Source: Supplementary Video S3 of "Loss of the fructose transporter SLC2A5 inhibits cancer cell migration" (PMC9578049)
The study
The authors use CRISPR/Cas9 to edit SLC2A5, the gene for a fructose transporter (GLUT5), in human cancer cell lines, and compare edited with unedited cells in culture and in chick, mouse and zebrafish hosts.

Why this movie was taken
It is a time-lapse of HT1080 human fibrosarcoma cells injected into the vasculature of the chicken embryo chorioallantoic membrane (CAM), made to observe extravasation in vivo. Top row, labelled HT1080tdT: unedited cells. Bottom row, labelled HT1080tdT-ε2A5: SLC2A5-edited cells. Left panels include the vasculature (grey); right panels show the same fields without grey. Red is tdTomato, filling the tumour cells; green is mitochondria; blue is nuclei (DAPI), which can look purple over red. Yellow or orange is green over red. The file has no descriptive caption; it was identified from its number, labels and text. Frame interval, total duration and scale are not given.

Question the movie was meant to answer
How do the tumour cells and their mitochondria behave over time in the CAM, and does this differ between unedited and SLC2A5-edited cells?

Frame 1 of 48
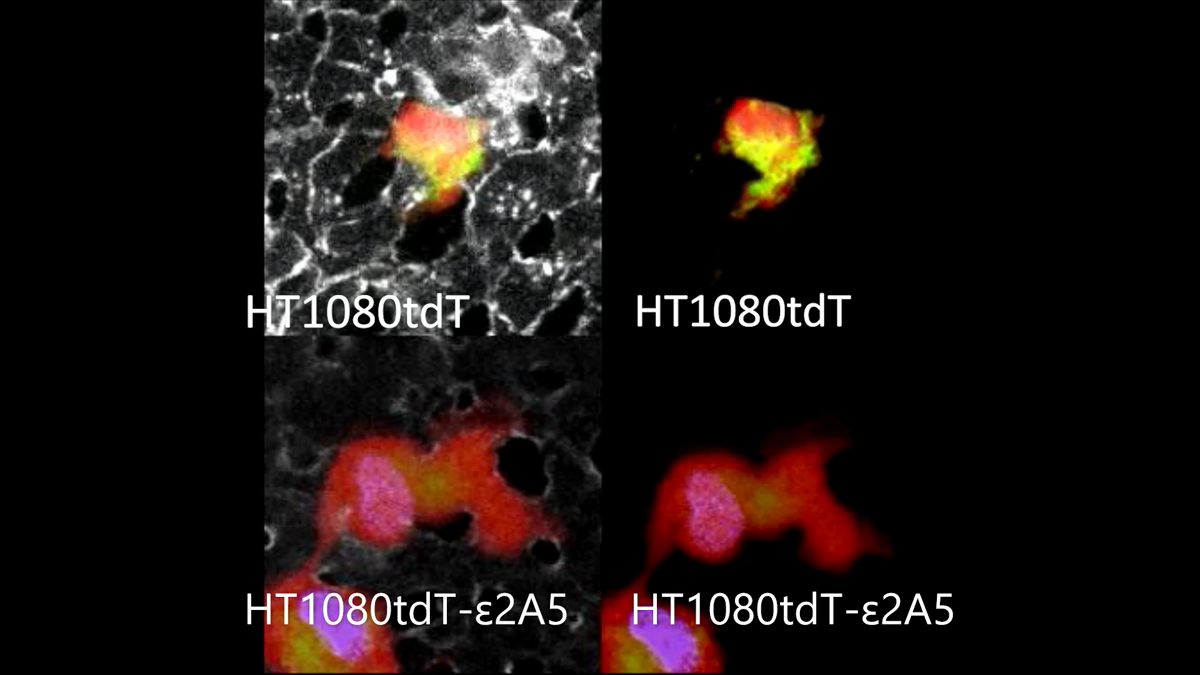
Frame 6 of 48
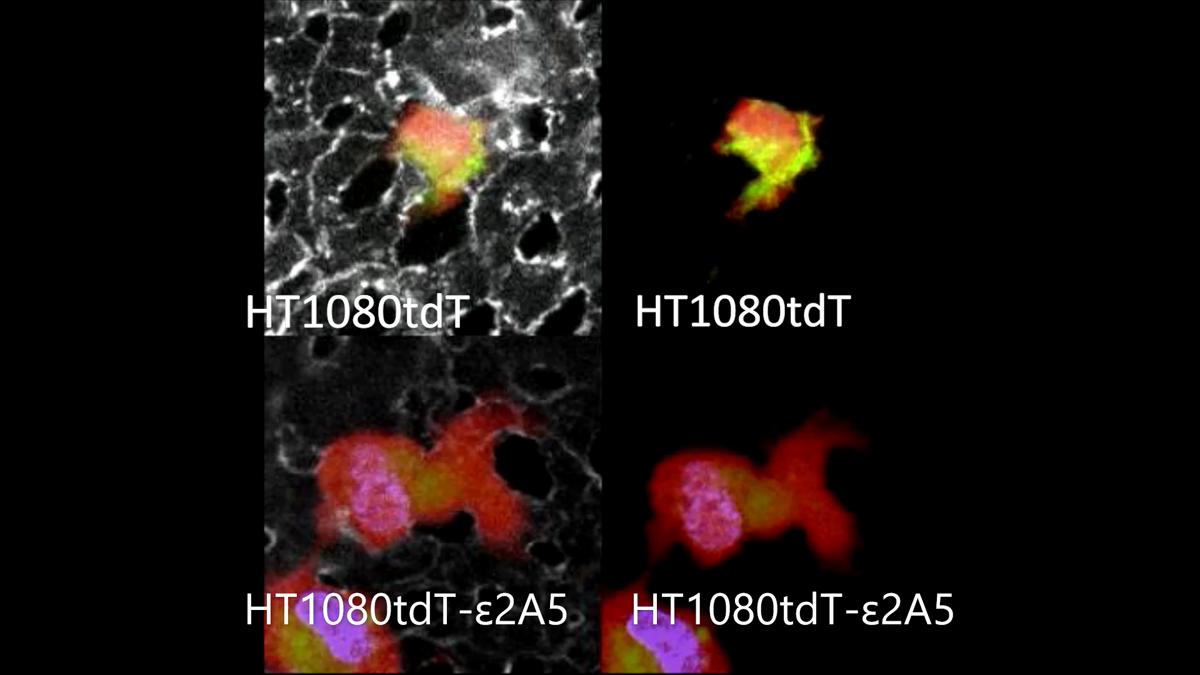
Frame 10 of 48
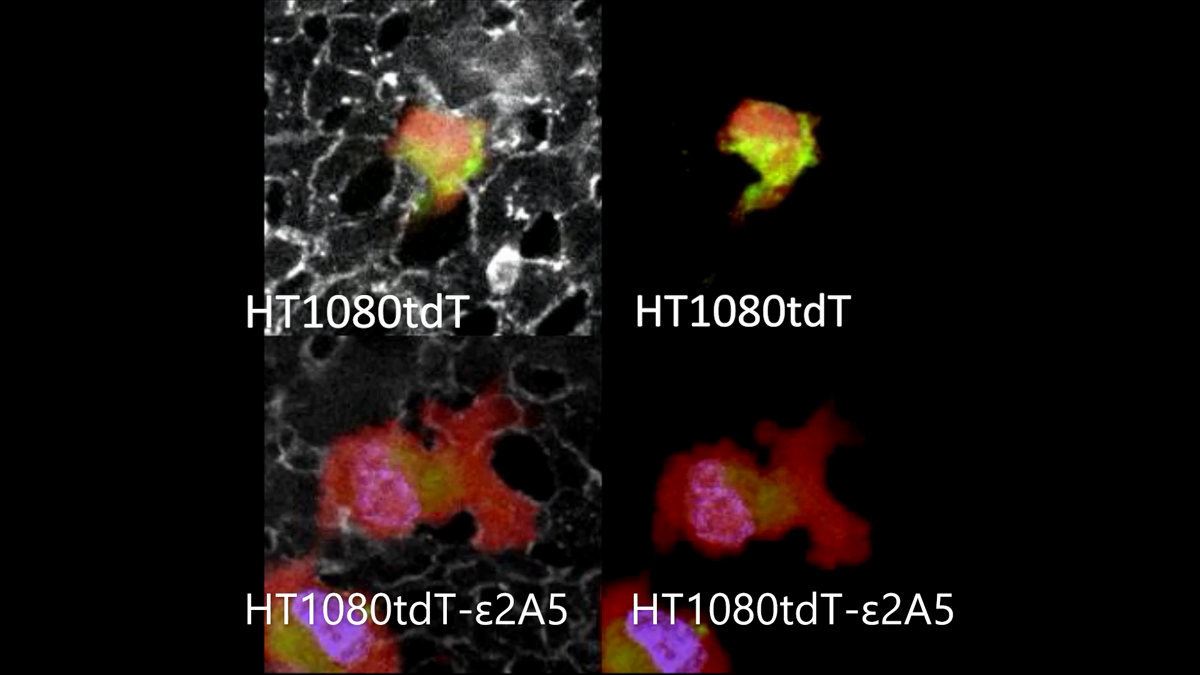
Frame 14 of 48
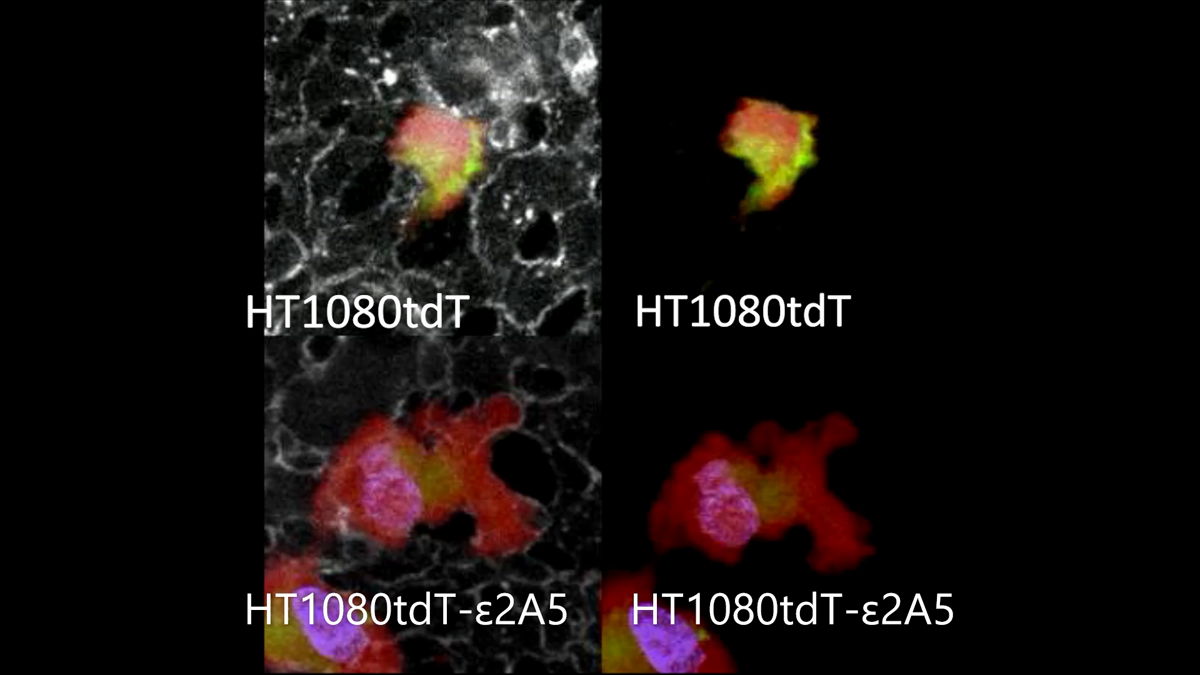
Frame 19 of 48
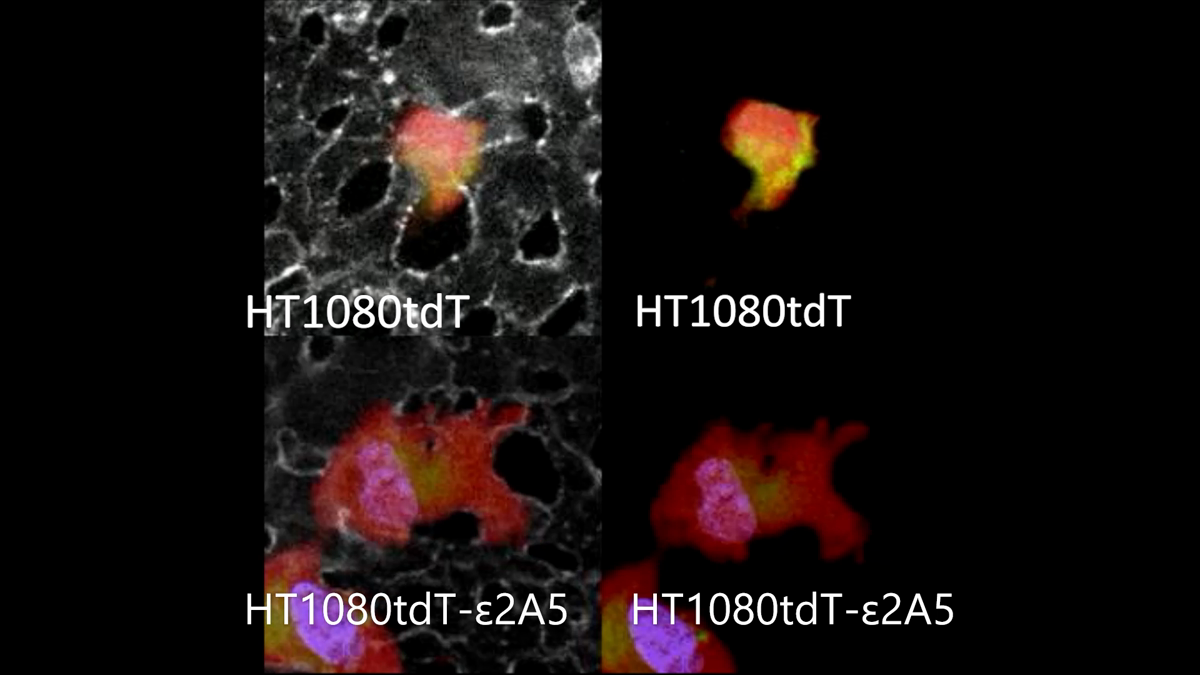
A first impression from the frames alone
Two edited cells lose and regain a tdTomato bridge while their nuclei turn in opposite senses. Seen: a thin strand joins the cells at frame 1, fades by 6 and is absent at 10. The neighbour then extends toward the cell (14-23), and a thicker bridge is present at 31-44. The edited nucleus turns about 30 degrees, mostly between 19 and 36, and the neighbour's long axis swings the opposite way. Established: nuclei are coupled to the cytoskeleton and can turn under unbalanced forces. Inference: the bridge may transmit traction to both nuclei. It could be a nanotube, a residual division bridge or simple contact. The background mentions no coupling between intravascular tumour cells. One pair cannot show causation.

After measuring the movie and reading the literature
Touching tumour cells re-link while their nuclei turn
In one pair of neighbouring edited tumour cells in a chick membrane, a thin link fades and then thickens while the two nuclei turn in opposite directions, but whether the link causes the turning is untested, and nuclei of ordinary cultured cells in the same study also turn as much.

Two edited fibrosarcoma cells lie side by side in the chick membrane, the lower one cut by the frame edge and partly under the label. The first reader saw a bridge vanish and return while both nuclei turned, and suggested that the bridge pulled on them. The tests that could show this, cutting the bridge, testing cytoplasmic continuity, z-stacks and isolated cells, cannot be run on this file. This is one pair at eleven distinct time points.

The link's fading and recovery are real as image signals. Its weakest point falls from frame 2 to a minimum at 10, is faintly back at 15-20 and peaks at 37, with the same course in both panels. Breakage is undecided: one panel keeps a faint red path at frame 10 while the other clips to black. By the end it is a broad cone drawn from the lower cell, more like a protrusion in contact than a nanotube.

The nuclei turn in opposite senses, by less certain amounts than stated. The upper long axis changes 23-25 degrees after frame 20, but texture matching gives only 8-16, so some is shape change. The lower turns 26-51 degrees depending on method. Tissue landmarks do not rotate together.

Timing is mixed. The lower nucleus takes its first and largest step between 10 and 15, when the link is weakest, and the upper waits until after 20. Yet all net turning follows the link's minimum, so traction is weakened, not excluded.

The culture movie is an imperfect comparison. Of seven usable nuclei, four turn 30 degrees or more, one of them uncertain, and three do not turn 20 degrees net. Two unedited neighbours turn in opposite senses. So such turns need neither the edit nor the chick tissue. But the turning cells touch others, and the one whose front crosses open space before new contact is still attached at its rear. Contact as a factor therefore remains untested. Video 1 shows strand contacts but no nuclei.

The source paper does not mention the bridge or nuclear turning in the text, figures and legends examined. Nuclear rotation in isolated carcinoma cells and dynamic tumour-cell links are published. What is left is one cropped pair showing both together. The likeliest reading, inferred rather than shown, is ordinary contact dynamics with each nucleus following its own changing cell.

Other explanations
Rivals 2 and 4 concern parts of the observation and can be true together with the best explanation.
1. Traction through the link turns both nuclei (about 10%). For: no net turn while the link fades, all of it while the link recovers; the upper turn overlaps thickening. Against: onset differs between the nuclei, the lower one's first step begins with the link at its weakest; no recoil or force readout; one pair.
2. The gap is depth, focus or display clipping rather than breakage (about 40% for the gap alone). For: faint residual red at frame 10 in the grey panel. Against: both cells and nuclei remain in view and are slightly sharper then.
3. Tunnelling nanotube or residual division bridge (about 10%). For: a thin strand at frame 2. Against: it becomes a broad cone continuous with the lower cell; no membrane or actin label; continuity untested.
4. The turn is only tilt or shape change (about 15% as the whole account). For: registration gives 8-16 deg against 23-25 by axis for the upper nucleus; the lower is cropped. Against: roughly steady area, and the same signs in every measure.
5. Whole-tissue rotation (below 3%). Against: opposite senses side by side, landmarks do not rotate together.
6. An effect of the SLC2A5 edit (below 3%). Against: turns in unedited nuclei. Not testable in the CAM, where only one unedited cell is shown.

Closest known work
Nearest opened: PMC12387757 (passages): nuclei of singly isolated Caco-2 carcinoma cells rotate about 50 deg per hour, driven by actin and myosin II. Same: nuclear turning in carcinoma cells, with no neighbour needed. Different: epithelial, in culture, one fixed sense, continuous.
PMC7226329 (passages opened): review of tunnelling nanotubes and tumour microtubes, formed by outgrowth or by dislodging of attached cells, lasting minutes to hours, with in vivo examples. Same: dynamic tumour-cell links. Different: no nuclear turning in the passages read.
PMC3972233 (passages opened): nuclear movement in glioma cells; its references list Levy and Holzbaur 2008, "Dynein drives nuclear rotation during forward progression of motile fibroblasts" (title only, not read). Different: patterned culture, no pair or bridge.
Openings only, not opened: PMC13578765 (nanotube-like links between tumour cells in vivo), PMC6627020 (HT1080 nuclear shape change in confinement), PMC8495265 (tumour-cell clusters extravasating).
What is left as new: one pair in the CAM in which a re-forming link and opposite nuclear turns occur together. Ten title-and-abstract searches found no such case; that is weak evidence of absence.

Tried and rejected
Half-maximum mask of the upper nucleus: outliers at frames 10 and 20, fixed low threshold preferred. Consecutive-pair registration of the upper nucleus: only +8 deg overall on a 2-degree grid, reported as evidence against the full 23-25 deg. Bridge width at 25% brightness: erratic. Dark-lumen area as a depth marker: regions merge, unusable, so depth change was not measured. First Video 2 segmentation failed for edited cells; redone on the panel without red. Video 2 nuclei excluded from the count: two unedited nuclei near or cut by the edge, one edited under the label. Unedited CAM nucleus: 171 to 147 deg but nearly round (1.2-1.3) and contaminated by other channels, not used.

